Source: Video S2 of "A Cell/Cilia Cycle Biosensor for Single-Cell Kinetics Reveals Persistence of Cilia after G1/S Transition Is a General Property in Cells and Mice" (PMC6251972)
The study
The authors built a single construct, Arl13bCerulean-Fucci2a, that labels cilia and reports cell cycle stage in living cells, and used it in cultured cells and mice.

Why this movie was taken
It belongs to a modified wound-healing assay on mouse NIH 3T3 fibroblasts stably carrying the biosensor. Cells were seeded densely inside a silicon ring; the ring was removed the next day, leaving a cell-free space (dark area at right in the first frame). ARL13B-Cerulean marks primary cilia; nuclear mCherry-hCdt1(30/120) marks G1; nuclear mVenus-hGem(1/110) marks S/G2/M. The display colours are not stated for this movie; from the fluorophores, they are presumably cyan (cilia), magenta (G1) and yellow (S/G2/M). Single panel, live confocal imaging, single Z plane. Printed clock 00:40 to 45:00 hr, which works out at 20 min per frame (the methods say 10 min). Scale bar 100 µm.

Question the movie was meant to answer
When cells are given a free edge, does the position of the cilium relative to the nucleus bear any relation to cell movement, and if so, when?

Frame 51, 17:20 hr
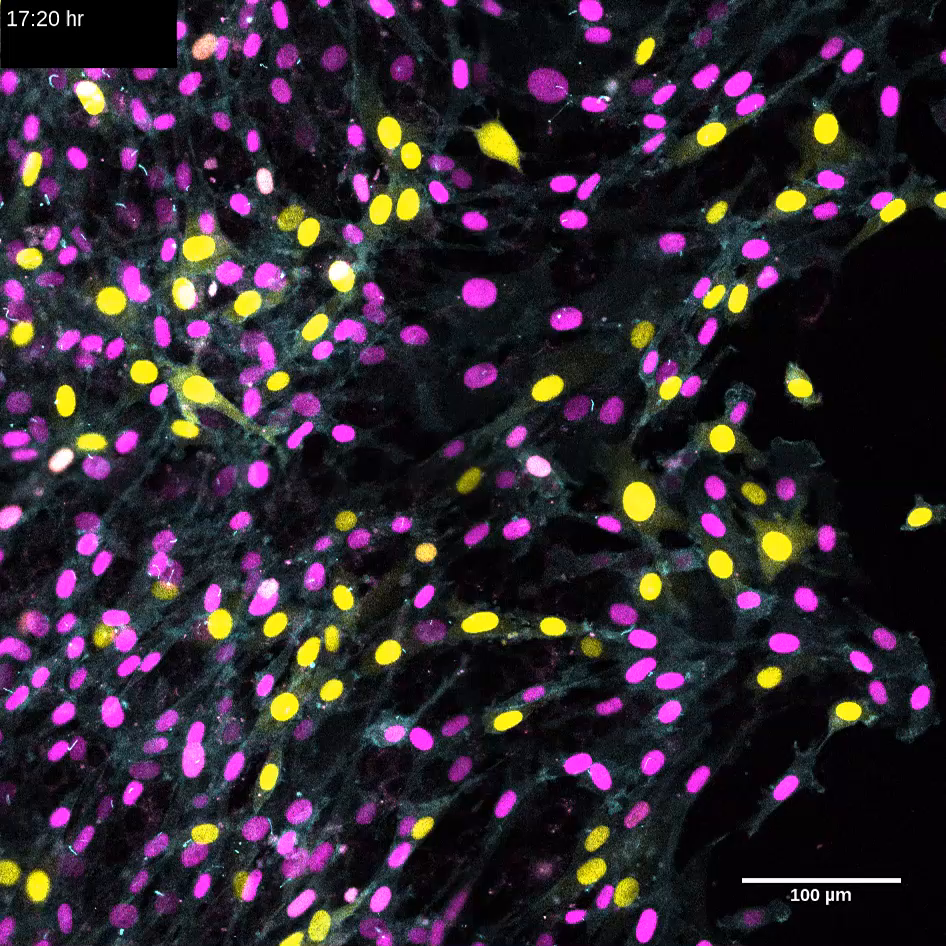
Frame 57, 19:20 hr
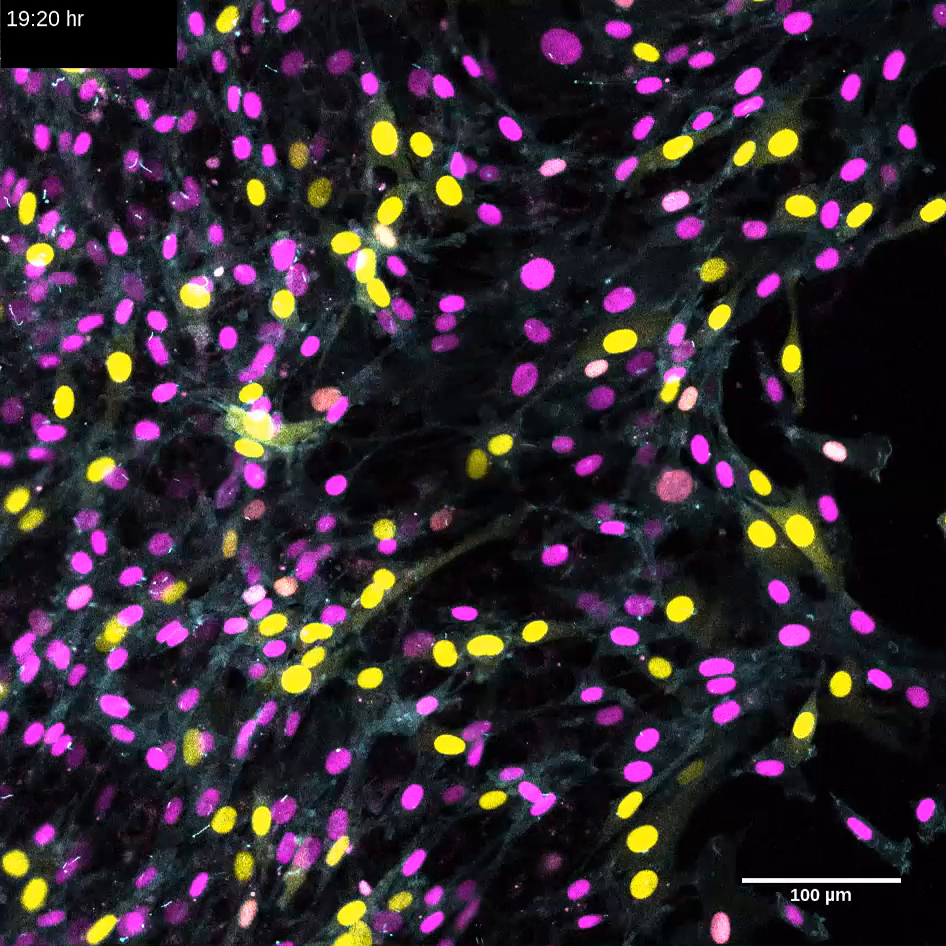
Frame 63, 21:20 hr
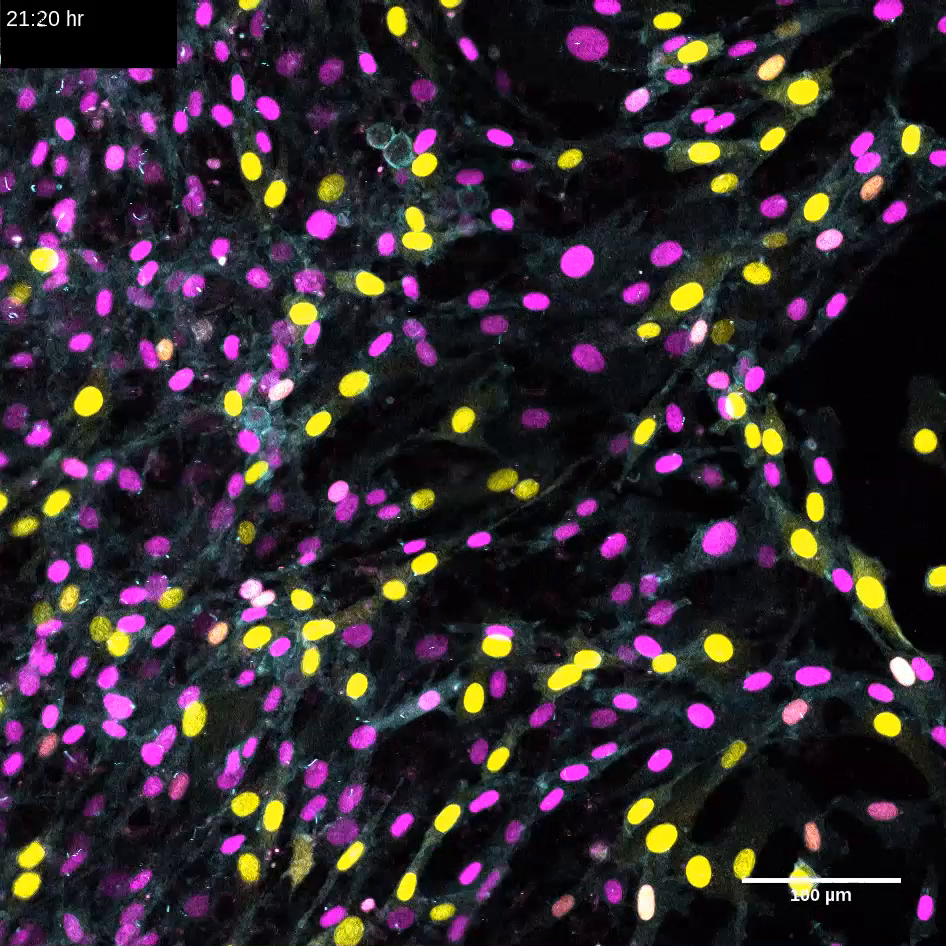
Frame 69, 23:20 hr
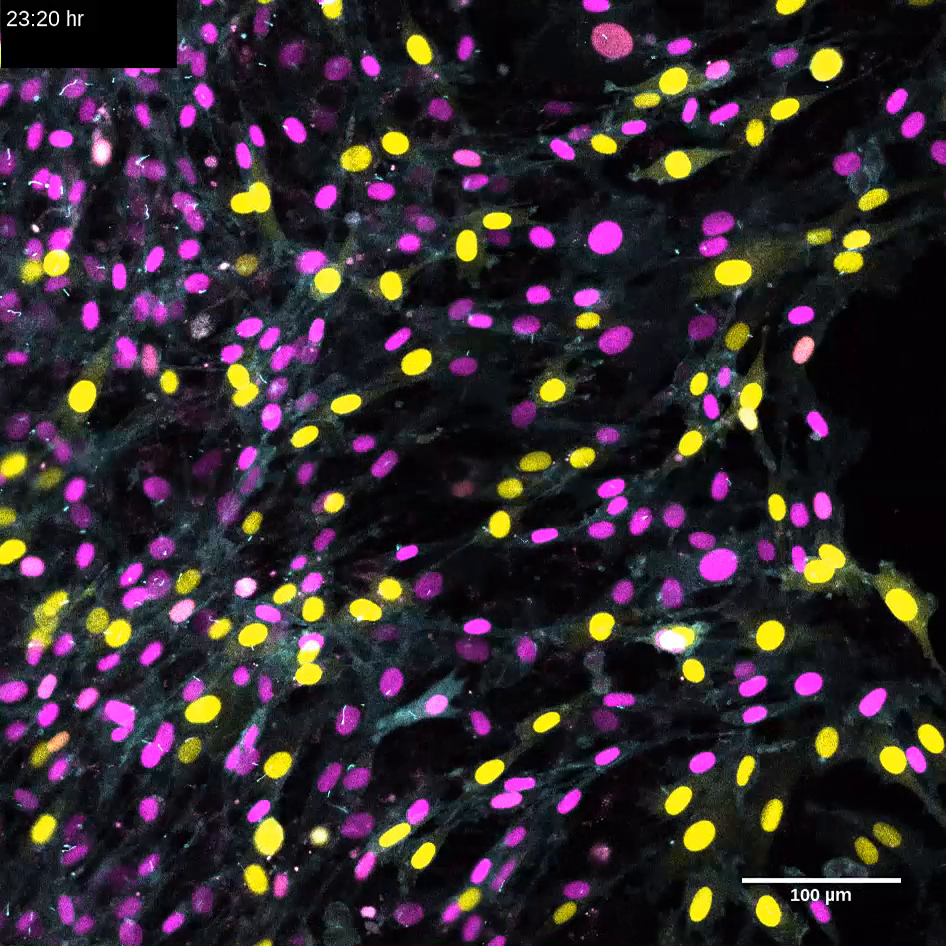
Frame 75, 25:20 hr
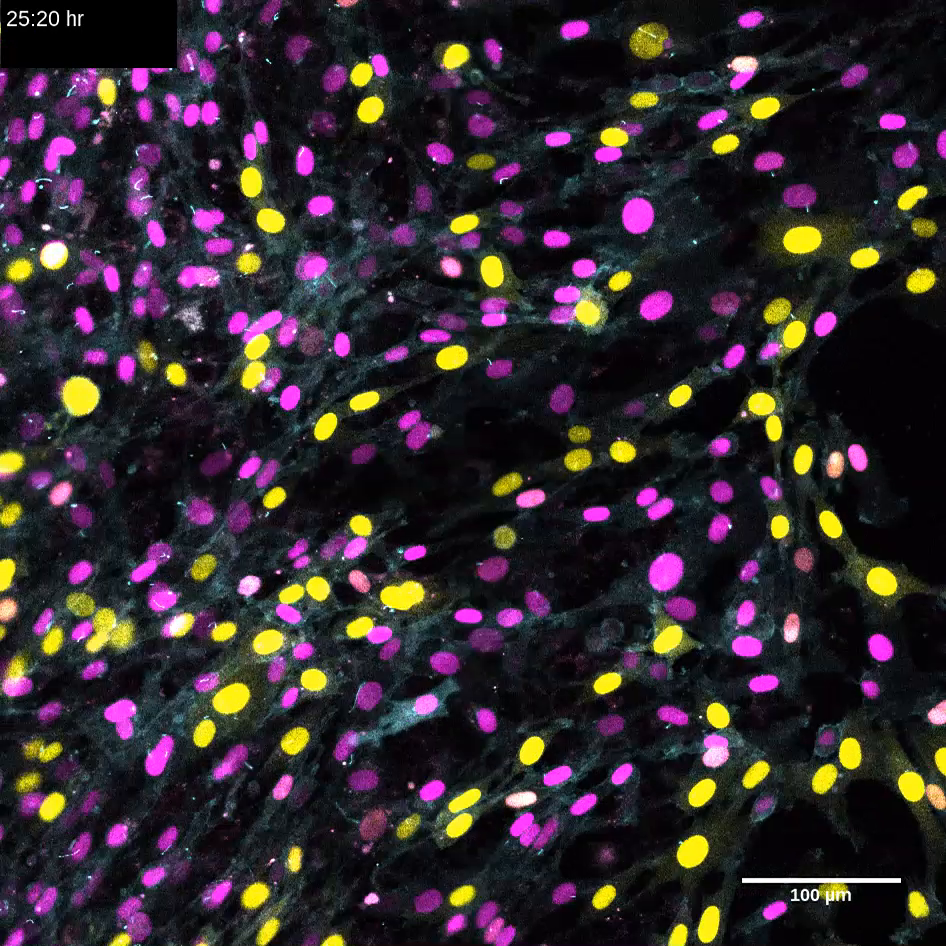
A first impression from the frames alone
A large fibroblast leaves G2 without dividing and becomes a single hCdt1-positive cell. Seen: a large nucleus with strong hGem at 17:00-18:20 is mixed and mostly hCdt1 by 19:20, then purely hCdt1. It stays one nucleus, is never seen rounding or filling with hGem, and remains mobile and hCdt1-positive to at least 31:20. Known: hGem loss with hCdt1 return but no mitosis is the Fucci signature of early APC/C-Cdh1 activity, which p21 promotes in G2 in other cells. Inference: the cell may now be a tetraploid G1-like cell. The exchange takes only about an hour, which argues for a switch and not slow fading. Light damage is a possible trigger.

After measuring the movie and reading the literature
Fibroblasts re-enter G1 without dividing
In each of two films of mouse fibroblasts with no drug reported, one large cell switched from the "after DNA copying begins" colour back to the "before DNA copying" colour with no visible division, and the one in the second film later switched forward again.

What could not be tested comes first: DNA content, p21, damage markers, depth and light dose. The events below are reporter changes without visible division; ploidy, mechanism and trigger are inferred.

A normal fibroblast past G1 loses the geminin reporter when it divides, and two small daughters then turn on the Cdt1 reporter. One large cell near the wound edge made that colour change without dividing. I followed its nucleus from the start of the film. It is geminin-positive for at least 17.5 hours, with a nucleus of about 1040 pixels, nearly twice the median. Some other track segments are geminin-positive as long, so the duration alone is not abnormal. From about 17:20 Cdt1 rises while geminin is still bright; between 18:40 and 20:00 nuclear geminin falls to background. One smooth outline changes evenly in separate channels. Its area falls about 16% but does not halve, and no rounding or second nucleus is seen. It stays Cdt1-positive for about 21 hours. The claimed one-hour exchange reflects display saturation: cytoplasmic geminin had been falling since about 15:00.

An automatic search found 128 changes in the normal direction and one in reverse, this cell. Those 128 were not viewed one by one, and divisions were not counted, so this is no rate.

Video S1, filmed without a wound, holds a second example: 1 cell in the 1 other testable film. A large flat geminin-positive cell fades, is nearly invisible for two frames, returns as one large Cdt1-positive nucleus, and about 15 hours later turns geminin-positive again. It was judged by eye; identity across the gap rests on place and size, and my automatic search missed it. If accepted, the wound is not required, and 1 of the 2 cells went through the reporter sequence of an endocycle.

Bypass of mitosis is about 92% likely for the first cell and 85% for the second. Early APC/C-Cdh1 activity fits both reporters; p21 and light damage are guesses.

The source paper reports normal progression and does not mention the event in the text passages, Figures 2 and 3, or supplement read; Figure 1's image was not opened. The phenomenon is known: mouse NMuMG/Fucci2 cells do this under etoposide, with 4C DNA measured, and RPE1 cells do it after DNA damage. What is left is one cell in each of two films of NIH 3T3 fibroblasts with no drug reported. It is a caution for users of the line, since a Cdt1-positive nucleus need not be a diploid G1 cell, and not a new kind of event.

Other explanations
1. Two cells swapping place: for, swaps do occur elsewhere; against, orange to red stages fill one outline evenly at f55-58 and no yellow nucleus reappears. About 1%.
2. Missed mitosis with a lost daughter: for, 20-min frames and the 16% area fall; against, no halving, no rounding, hGem falls gradually over f55-59 in a smooth nucleus; a filmed division in this movie (track 97, f26) rounds up and leaves small nuclei. About 3%.
3. Mitotic slippage or failed cytokinesis into one nucleus: for, also gives one large nucleus; against, no rounding and no hGem filling the cell at the switch; in mmc2 the dark gap leaves it more open. About 3%.
4. Bleaching, focus or display change: against, neighbouring nuclei keep hGem (by eye) while hCdt1 rises as hGem falls. About 1%.
5. The cell was already polyploid, so this is a later endocycle: for, the very large nucleus; compatible with bypass and not excluded. About 30% as a modifier.
6. Triggers (light damage, crowding, wound): untested. The wound is not required if the single mmc2 case is accepted.

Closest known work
Nearest, opened: PMC3277280. Mouse NMuMG/Fucci2 cells under etoposide go from green to red without division or M-phase features, with 4C large red nuclei; Cdk4 inhibition also gave endoreplication. Same reporter pair and same sequence; differs in drug trigger and cell type, and it measured DNA. Left as new: only that 1 cell in each of 2 films of NIH 3T3 fibroblasts does this with no drug reported.
PMC12316910 (passages opened): RPE1 FUCCI cells go from G2 to G1 after DNA damage through p21, CDK2 inhibition and APC/C-Cdh1; after direct CDK2 inhibition they re-enter S phase. Its untreated controls were plotted but I did not view that figure.
PMC5418196 (abstract only): p21, cyclin B1 sequestration and APC/C-Cdh1 in G2 after damage.
PMC12871375, PMC7619399 (abstracts only): G2 exit and genome doubling under drugs or high cyclin E.

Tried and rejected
Two automatic trackers lost the target at f58 and at f45 going backwards; replaced by hand anchors with local refinement. A first colour-switch survey missed the target and gave 8 false candidates. The improved survey found the target, but in mmc2 it missed the real case and returned one mislink; counts are therefore minimum counts, and 1 against 128 is not a rate. Full hGem durations from tracks were too broken by lost links (3-62 frames) to say that 17.5 h is abnormal, and some tracks were hGem+ for as long. Cytoplasm values at f24-38 are contaminated by yellow neighbours. The target's cilium could not be resolved.

